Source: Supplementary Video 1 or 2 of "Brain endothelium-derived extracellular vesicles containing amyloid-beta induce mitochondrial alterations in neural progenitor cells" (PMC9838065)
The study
The authors collect extracellular vesicles (EVs) released by cultured human brain endothelial cells (hCMEC/D3) treated for 48 h with 100 nM amyloid-beta 40 or with PBS as vehicle control, and test what these EVs do to human neural progenitor cells.

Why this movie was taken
It is part of the basic characterisation of the isolated EVs. It is a nanoparticle tracking analysis (NTA) recording on a Nanosight NS300. There are no cells in view: EV pellets, precipitated from culture medium, were diluted 100-fold in filtered PBS and filmed in suspension. No fluorescent label is mentioned for this assay; in NTA, bright spots are light scattered by particles, and their motion is used to estimate size. Single grey-scale panel. Five 15-s captures were recorded per sample; this file has 374 frames, but frame interval and scale are not given. Unsure: whether this is Video 1 or 2, and whether the sample is from PBS- or amyloid-treated cells.

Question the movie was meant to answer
What are the number and size distribution of the particles in the EV preparation?

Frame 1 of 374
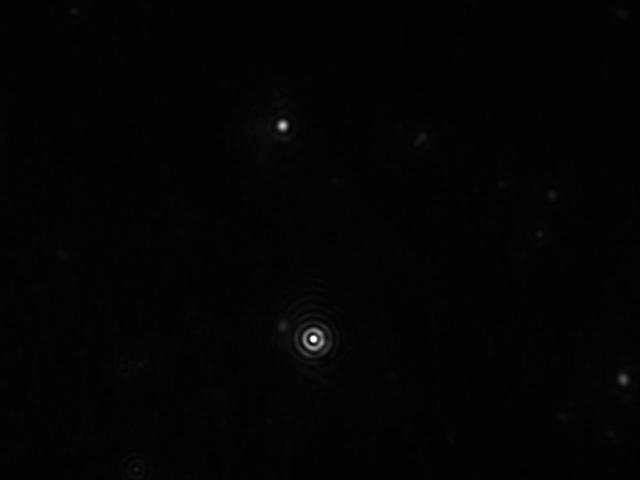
Brain endothelial cells release membrane-bound vesicles into their surroundings: exosomes, when multivesicular bodies fuse with the plasma membrane, and larger vesicles that bud directly from the surface. Both kinds carry proteins, lipids and RNA, which in the body could reach neighbours such as neural progenitors. Here the vesicles are already separated from their hCMEC/D3 parents and suspended in PBS, where they should be passive, jostled by water molecules. Small vesicles diffuse faster than large ones, so tracking each one's motion gives its hydrodynamic diameter, and counting them gives concentration.

In this frame the suspension is sparse, with roughly a dozen or so well-separated particles, as suits single-particle tracking. They are heterogeneous: most scatter weakly, while two are much brighter. Scattering rises very steeply with size, so the faint ones are probably small vesicles and the bright ones larger vesicles or aggregates. The rings around the brightest are diffraction from a strong, probably defocused scatterer, so their width is not its diameter.

Scatter alone cannot prove that a particle is a vesicle; precipitation from medium can also bring down protein aggregates and lipoproteins. One still frame shows no diffusion, and nothing here reveals whether the donor cells received amyloid-beta.

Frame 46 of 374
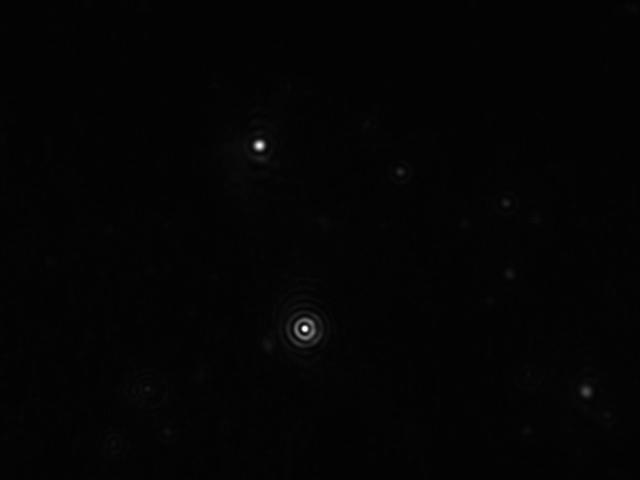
The particles are now visibly diffusing: each is knocked about by water molecules, so neighbours wander independently. The brightest scatterer wavers back and forth, and the faint particle beside it shifts from one side of its flank to the other, so the two are not rigidly joined. An elongated faint spot resolves into two particles that move apart, one becoming very dim, probably as it leaves the focal plane. Two other faint particles close in, stay within each other's scatter through the middle of the interval (about frames 19-34) while their axis turns, and then edge apart. One is sharp and one ringed for much of this, so they may lie at different depths. I see no lasting clumping.

Most particles also shift the same way (about four in five of those that can be followed), but by unequal amounts, which suggests slow bulk flow or convection added to Brownian motion. Sizing must remove that shared drift, or vesicles would appear to diffuse too fast and be read as too small. The brightest particle shows one of the smaller net displacements, consistent with a large body, but drift and a single short track make this weak evidence.

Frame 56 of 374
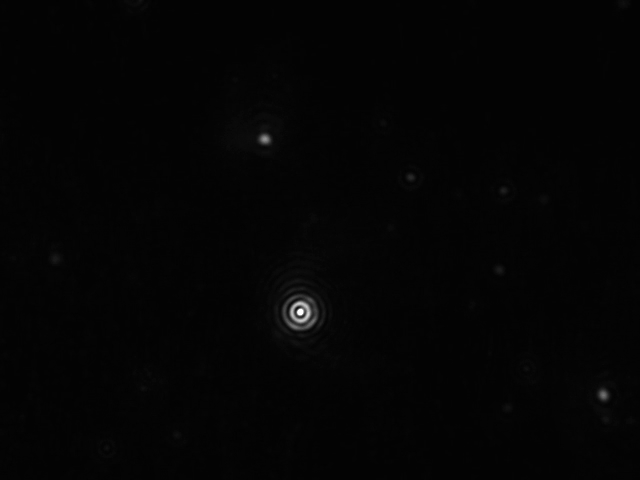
The vesicles keep diffusing, and the sideways bulk flow noted earlier has faded. Over these ten frames, sideways displacements go either way about equally, as expected when independent thermal collisions dominate. About two-thirds of the trackable particles, the brightest included, do end slightly higher, so a weaker drift in that direction may remain, smaller than the individual wanderings.

The brightest particle moves about as far as many faint ones, so my earlier hint that its small displacement reflected a large body is not supported; one net displacement says little about size, and many steps must be averaged.

The particles also vary in scatter. The second-brightest brightens and dims from frame to frame and ends weaker, the one near the far edge brightens, and a faint particle appears where none was visible. Slow changes like the last two probably reflect a changing position relative to the focal plane or laser beam. This exchange limits track length, especially for small, fast vesicles. The dim companion of the brightest particle fades into its rings and reappears on the same flank, so loose association remains possible but unproven.

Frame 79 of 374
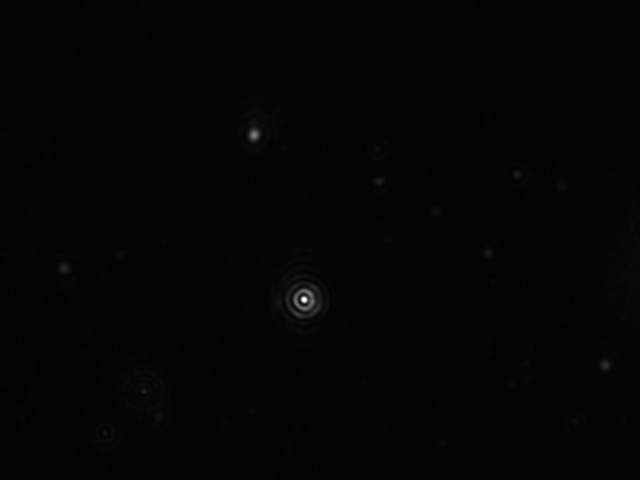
The vesicles keep wandering without any sign of clumping. One faint particle moves away from the middle of the field and then reverses back past its starting point, a change of heading that points to thermal collisions rather than steady flow. Slightly more particles shift one way than the other, so a weak shared drift may remain.

The two strongest scatterers end closer to their starting points than most faint particles do. That fits larger, slower bodies, but a few faint ones moved just as little, and size needs many averaged steps.

Both strong scatterers flicker. The second-brightest brightens and dims repeatedly, and the brightest twice loses about half its scatter within a frame or two and recovers as quickly, while its rings and position hardly change. Either may be an irregular aggregate tumbling, or two close scatterers whose light interferes. Meanwhile a broad-ringed, probably out-of-focus particle becomes clearer, and the one near the far edge fades, so the countable set keeps changing. A dim spot still sits at the brightest particle's flank, at a different angle, so it is either loosely associated or diffusing nearby.

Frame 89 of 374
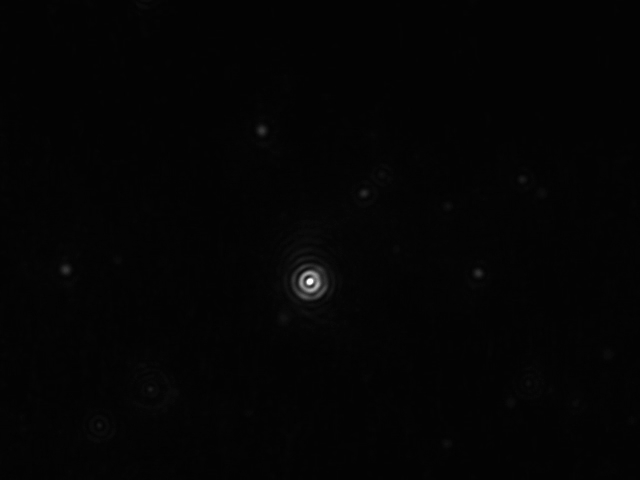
The vesicles remain independent Brownian particles, and two encounters here give no sign of sticking. Above the brightest particle, two faint ones come close, then move apart again along a different line, so they probably only passed each other, perhaps at different depths. The dim spot at the brightest particle's flank now lies clearly outside its main rings. As the bright particle moved one way, the dim one went the opposite way, which argues against the loose association I had kept open.

The brightest particle travels farther than the second-brightest and several faint ones, mostly in an early burst. The restraint I noted at frame 79 therefore did not persist, and brightness and a short displacement do not rank these particles by size.

Headings still differ, so shared drift is not dominant. The brightest particle suddenly collapses to well under half its scatter around the middle of the interval and is back almost at once, nearly in place, so it flickers as the second-brightest does; tumbling or interference between close scatterers would act that fast. The second-brightest also dims sharply and partly recovers, while the particle near the far edge fades more gradually, probably through a depth change.

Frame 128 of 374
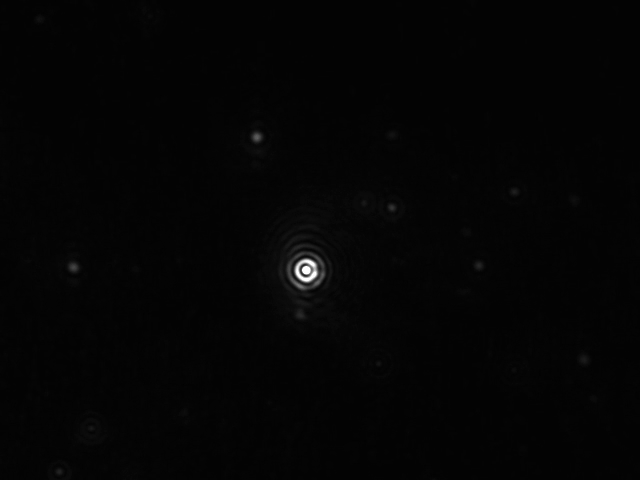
The vesicles keep diffusing and trading places within the observation depth, still without visible clumping. The two faint particles above the brightest one approach again and, judging by their sharp and ringed appearances, pass each other and separate on swapped sides. This looks like a passing encounter, probably at different depths.

The second-brightest particle sinks almost to nothing for many frames, then returns nearly where it was, briefly elongated, but to only about a quarter of its early peak. This slow loss and partial return suits a change of depth in the light sheet or focal plane. Rapid flicker continues on top of it, which suits a tumbling aggregate or overlapping scatterers, so two processes may be at work. Meanwhile, a broad-ringed particle fades toward one lower corner and others appear near the edges, so counts must be averaged over many frames.

My case against an association at the brightest particle's flank was too strong: the dim spot swings round it at a roughly steady distance. A loose tether or chance proximity both remain possible.

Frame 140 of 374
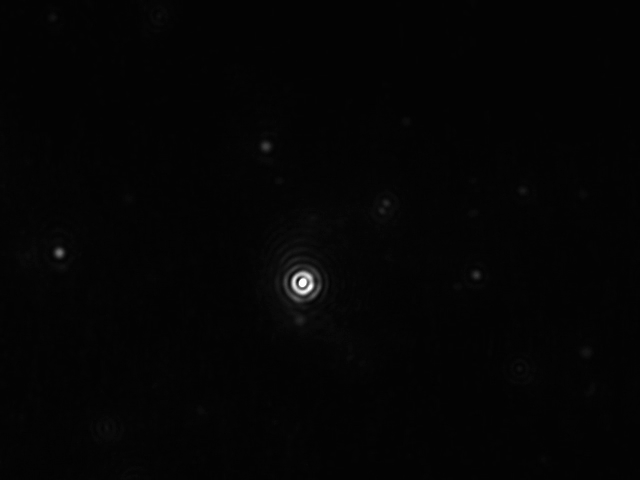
Two of the diffusing particles stay close together for longer than in their earlier passes. The pair above the brightest one closes in, overlaps almost completely, then persists as a tight doublet through the last several frames, its axis turning as it goes. They may have stuck loosely, but two particles stacked at different depths would look similar, as with the faint pair that lingered and parted before frame 46, and their overlapping scatter could distort the apparent gap. Tracking software could count such a doublet as one particle.

The brightest particle's neighbour looks less tethered than I suggested: their separation grows, then shrinks by about a third as the bright one moves toward a nearly stationary spot. A slack link is not excluded.

The second-brightest nearly vanishes and rebounds within a few frames. If this file is one 15-s capture, that takes under 0.2 s, probably too quick for a round trip through the beam, so a tumbling irregular aggregate or optical interference becomes likelier. Other particles do not dim in step with it, and headings remain mixed.

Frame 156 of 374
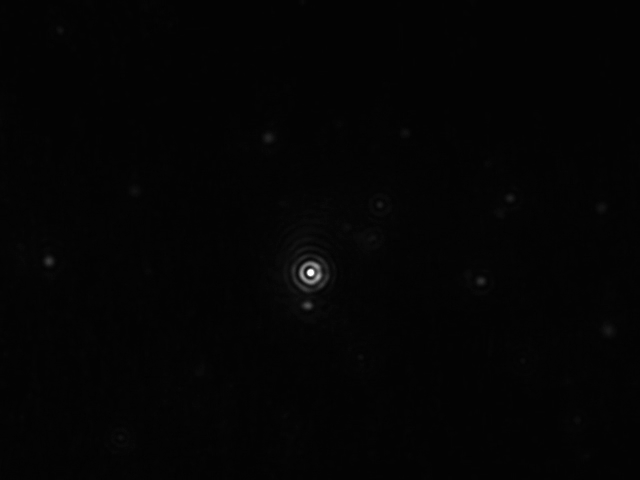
The tight doublet did not last, so the sticking I considered at frame 140 is not supported. Its two faint particles separate within the first few frames and keep spreading apart, each with its own diffraction rings. They later close part of the gap without rejoining, and one finally becomes very dim, probably as it leaves focus. That is what independently diffusing vesicles do after a chance overlap, although weak, reversible contact cannot be excluded.

The dim neighbour of the brightest particle behaves differently. It stays on the same flank at a fairly constant separation, swings from one side to the other and partly back, and brightens as it goes. Both end up displaced in much the same direction. Part of that is shared drift, because about three-quarters of the trackable particles now move sideways the same way and by a similar amount; the common upward part is not explained by drift. That leaves a flexible link, hydrodynamic coupling or coincidence all open, with little to favour one.

The flickering particle above them brightens in single-frame flashes and fades again, while others do not follow its rhythm, still consistent with tumbling.

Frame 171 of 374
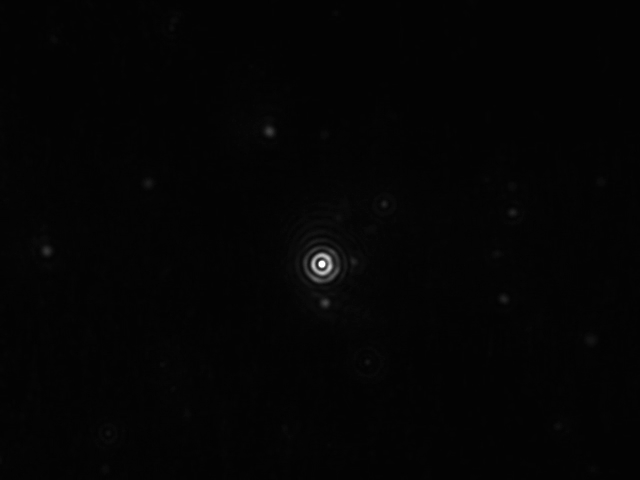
The vesicles keep diffusing independently, with headings still mixed. The pair member that had nearly vanished becomes visible again, so its loss at frame 156 was probably a brief change in depth or scatter. It then moves away from its former partner and approaches the brightest particle, ending just outside its main rings. No contact is resolved, and a tracker could lose so faint a vesicle in that glare.

The brightest particle's other neighbour stays on the same flank, but their gap narrows, then widens by about two-fifths, mainly as the bright one moves off while the dim one barely shifts. That excludes a rigid short link and weakens the flexible one I favoured.

Near an edge of the field, another scatterer appears, looks two-lobed, almost vanishes, returns bright and asymmetric, then fades to a faint streak. This suggests an irregular aggregate tumbling through rotational diffusion, although two overlapping particles could interfere similarly. Such aggregates could be read as large single vesicles.

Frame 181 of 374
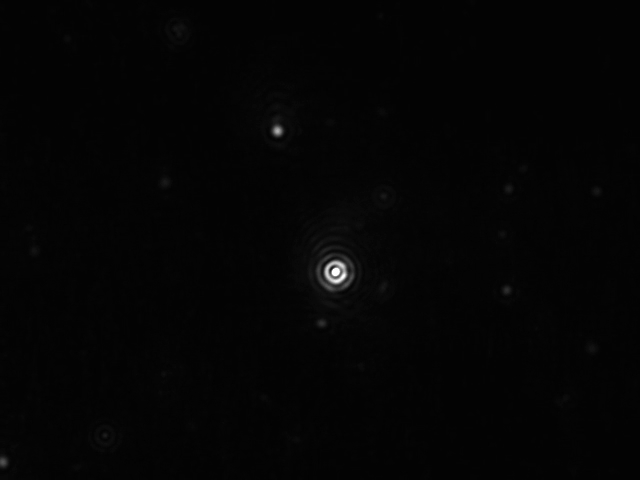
The two faint vesicles beside the brightest scatterer now move off from it independently, which further weakens the idea of a tether. The gap on the flank grows by roughly half, mostly at the end; the one below it widens by about a third, mostly at the start. Two passive particles drifting apart by chance would do this, though a long, slack link is not excluded.

Three particles on one side of the field move opposite to this group, while two beyond them barely move, or move the other way, so uniform drift cannot explain the displacements.

The edge scatterer I suspected was an aggregate flashes brightly with round rings, vanishes, flashes again lopsided, then dims, all at nearly the same place. Between flashes its core can look double. The second-brightest peaks at a different time in its last brightening, so fluctuating illumination is unlikely; a tumbling pair or aggregate remains plausible, with chance overlap of two particles the main alternative.

A ringed particle below loses more than half its scatter but stays traceable, so it has dimmed rather than left, while another enters at a lower corner.

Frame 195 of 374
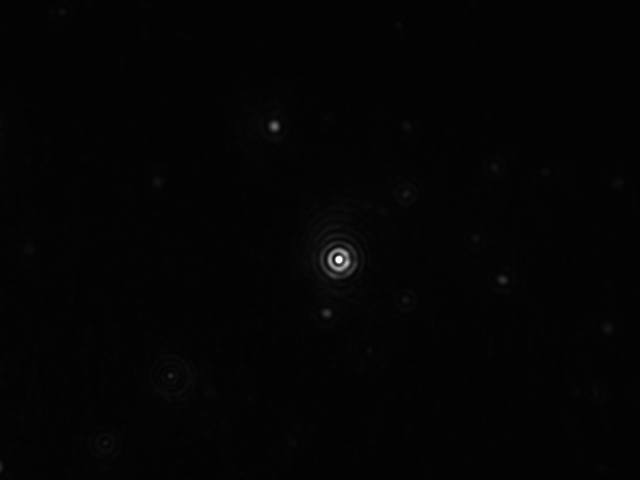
The brightest scatterer and its two faint neighbours keep diffusing without shared motion, so a tether to the flank neighbour now looks unlikely. That gap holds at first, then grows by about half as the neighbour moves down and away. The gap to the particle below shrinks by roughly a fifth before reopening to its starting size. On the far flank, adjacent vesicles move in opposite directions, so drift is not dominant.

The edge scatterer repeatedly flashes and vanishes at nearly the same place. Dark stripes now cross its rings, and its core at times splits in two, upright in some flashes and side by side in others. This looks like light from two close scatterers interfering, probably a tumbling doublet, though chance overlap remains possible. The two brightest particles sometimes dim together but often do not, and the fainter particles show no common dimming, so fluctuating illumination is an unlikely cause.

The ringed particle below stays faint but visible, so a dim spell alone would overstate population turnover.

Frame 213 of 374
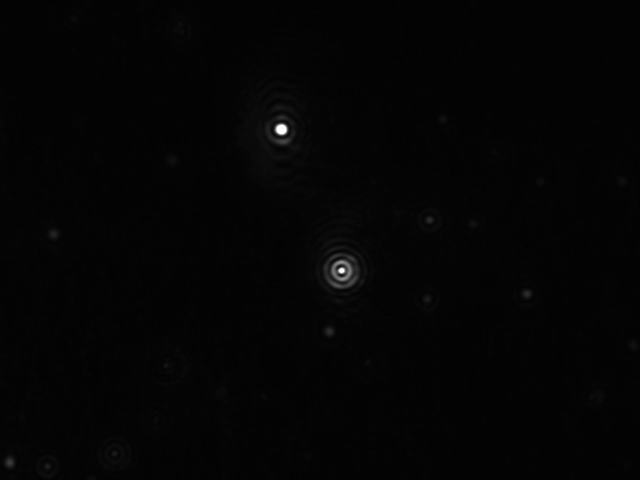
Bulk flow has regained some influence: most trackable vesicles shift toward the same side of the field, about three in four. Their movements across that direction still differ, so Brownian motion continues on top of the flow. Slow convection is probably responsible, and must be subtracted before sizing. The two strongest scatterers advance less along this direction than most. Flow at one depth should carry large and small particles alike, so this could reflect chance steps or slower fluid at other depths, and does not measure size.

The second-brightest particle rises on the whole but drops sharply several times on the way, sometimes to a quarter of its scatter between adjacent frames, and ends in one of its strongest flashes. Over the same frames the brightest weakens by nearly half. These opposite trends argue against changing illumination, and the abrupt drops support an irregular, tumbling aggregate, although interference from an overlapping neighbour could mimic it.

The faint particle below the brightest keeps a fluctuating, slightly wider gap, with no evidence of binding. Near a lower corner, particles move in from the edge, so some population turnover is genuine.

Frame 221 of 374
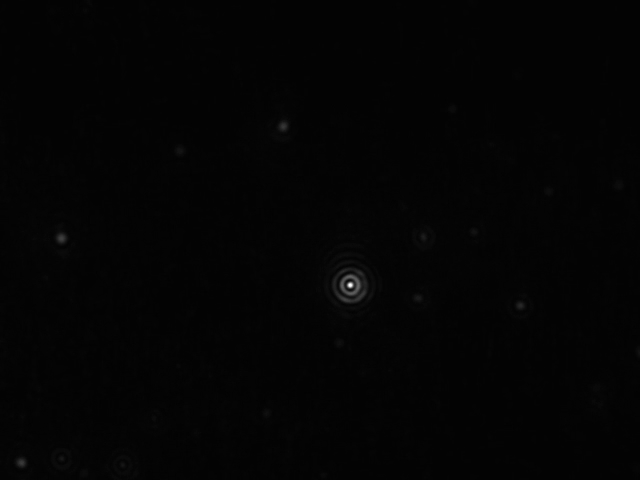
The flow of frame 213 probably still runs, but over so few frames the vesicles' own steps mask it: about two in three trackable particles still shift toward the same side, while others go the opposite way, and both groups include upward and downward steps. A uniform current cannot account for the spread; independent Brownian steps over a slow, perhaps uneven convection can.

The second-brightest particle gives the clearest clue to its own nature. It dims and looks elongated, regains near-maximal scatter, then collapses to a faint spot between adjacent frames, with hardly any sideways movement. The brightest particle dims far less, and faint ones persist. Leaving the beam within one frame seems too abrupt, so a tumbling irregular aggregate, or interference from a close pair, remains likelier. Brightness is therefore a poor guide to its size.

The brightest particle and the faint one below it move in nearly the same direction with little net change in gap, but the gap and angle fluctuate along the way, so this does not establish a tether. A neighbour closes about a fifth of its distance without contact.

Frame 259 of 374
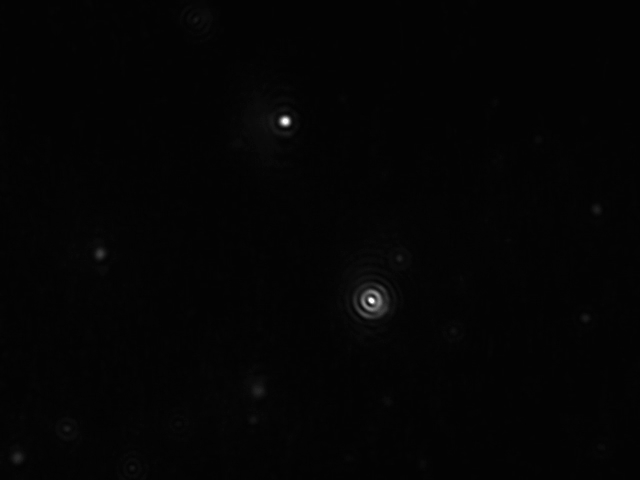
Slow bulk flow now clearly carries the vesicles: eleven of thirteen particles that can be followed throughout end displaced toward the same side, the brightest included, and one on the far flank travels that way persistently. Another on that flank goes the opposite way and the second-brightest hardly advances, so the flow is uneven, perhaps with depth, and Brownian steps continue on top. Uncorrected, this drift would make vesicles seem to diffuse too fast.

The brightest particle passes through a long dim spell, falling to about a third or less of its usual scatter before recovering by the end. The second-brightest does not follow it; it flickers throughout, often three- to fivefold between neighbouring frames, while jittering close to one spot. A slow change like the first suits movement in depth, the fast one a tumbling aggregate or interfering close pair, and their mismatch argues against changing illumination.

The brightest particle drifts upward, then reverses and makes its longest steps late, ending with a lopsided core. A faint ringed vesicle comes within its outer rings, but the gap reopens as the bright one moves on, so no binding is evident. Below, a broad, blurred spot gradually strengthens, probably a particle entering the observed depth.

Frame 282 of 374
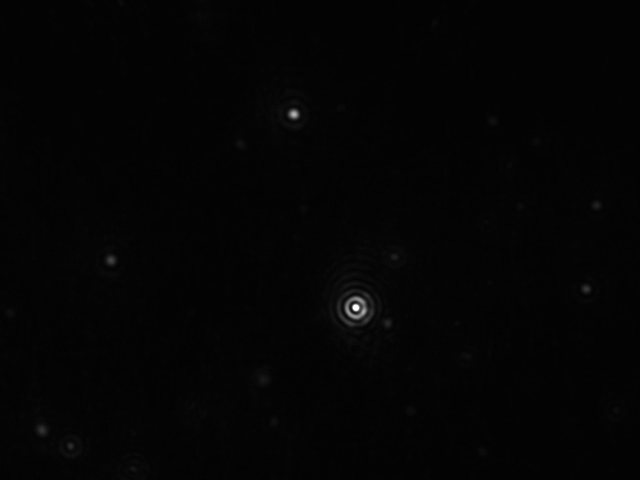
The vesicles keep diffusing on a continuing slow flow, with about seven in ten still displaced toward the same side, though the brightest moves against it. Close encounters still do not end in visible clumps. A faint particle emerges from the lower edge of the brightest one's rings partway through, swings round to its flank and becomes distinct as the bright one moves off. It may have diffused into the observed depth or been hidden by glare. The ringed vesicle above first closes in, then its gap widens by about half, again arguing against binding.

The second-brightest particle goes on flickering, dimming and brightening several times, with its deepest drop coming late while the brightest stays strong. The two are weak together once in between, but nothing else makes a shared illumination change likely, so tumbling or interference remains the better account. The blurred spot below nearly vanishes and returns, so its earlier strengthening was not a simple entry into view.

Near the lower corner, one particle advances steadily inward while its ringed neighbour advances and then doubles back, more than uniform flow can explain.

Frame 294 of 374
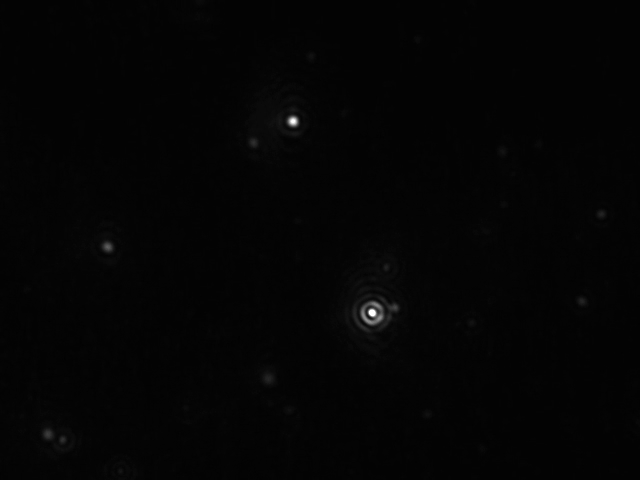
The vesicles continue to diffuse independently, and this time three of them close in on neighbours. The faint particle at the brightest one's flank fades into its rings, then emerges swung round to the other side of that flank. The gap narrows by about a third early on, then barely changes as both shift. Brief adhesion is possible, but glare hides the closest approach, and earlier encounters like this came apart. The ringed vesicle above also draws nearer without touching.

Near the lower corner, the gap in the pair halves, mostly late. One is ringed and the other blurred, so they probably lie at different depths and need not be meeting.

The second-brightest particle becomes lopsided, collapses to a faint spot almost in place, then returns to full strength while the brightest stays strong. A scatterer near the edge dims only as that recovery begins. This mismatch again favours tumbling or interference over changing illumination. Particles on one flank sink while the edge scatterer rises, so uniform flow cannot explain the motion.

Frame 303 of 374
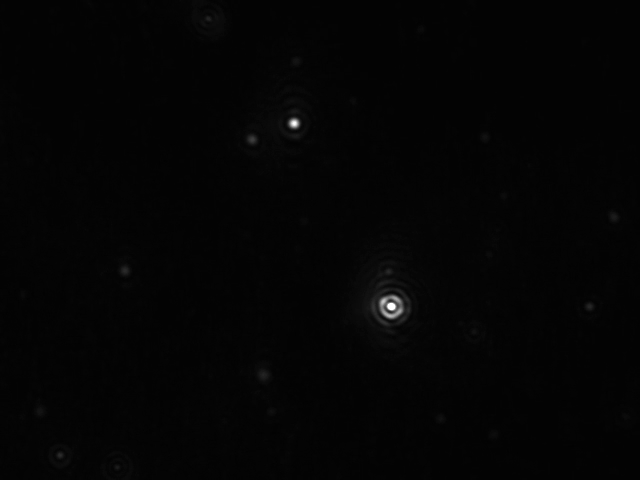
The vesicles keep diffusing independently, and the approaching pair near the lower corner comes apart instead of aggregating. Their gap more than triples as the blurred one moves up and the ringed one down, the first fading on the way, which supports the view at frame 294 that they only overlapped at different depths.

The brightest particle moves sideways onto its flank neighbour, which barely moves until it merges into the rings and is no longer resolved. Bound particles should move together, so the brief adhesion I allowed earlier loses support; whether they touch now is hidden by glare. The ringed vesicle above also looks closer, mainly because the bright one moved toward it.

The second-brightest dims, recovers, weakens to a lopsided spot and is strong again by the end, while the brightest stays strong, again favouring tumbling or interference, although both weaken somewhat during the first dip. Near the upper edge, a broad-ringed particle becomes distinct late, probably moving into the observed volume. Headings elsewhere remain mixed.

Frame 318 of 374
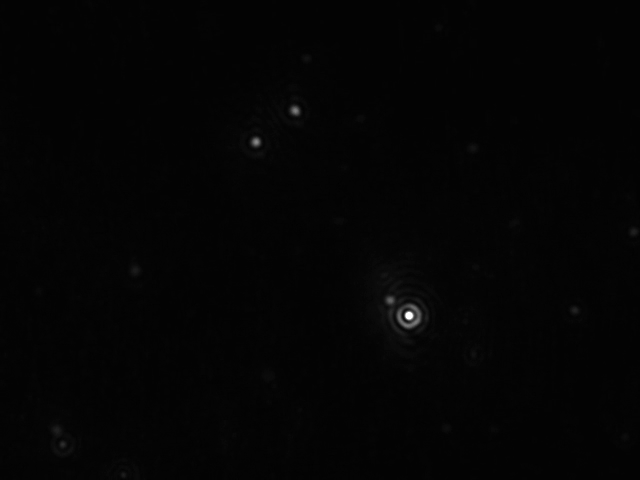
Independent diffusion separates the close encounter hidden by glare at frame 303. The dim particle emerges almost at once, but on the opposite flank from where it vanished, so the brightest one has passed across it; the gap then more than doubles. Both shift the same way, but the brightest moves farther and downward while the dim one edges upward. Passing across without carrying it along argues against firm adhesion and fits different depths, though a brief touch cannot be excluded. The gap to the ringed vesicle above also widens, by about a third.

Slow flow again shows in the rest of the field: about four in five trackable particles shift toward the same side, and two in three sink. The pair near the lower corner approaches again, unevenly, to about a third of its starting separation. Its earlier separation makes this another probable chance pass; the ringed and blurred appearances still suggest different depths.

The second-brightest dims and recovers repeatedly, while its nearby fainter particle strengthens enough to outshine it briefly. Their unmatched changes favour tumbling, interference or depth movement over fluctuating illumination. The broad-ringed particle near the upper edge disappears and the blurred spot below fades, probably through changes in depth.

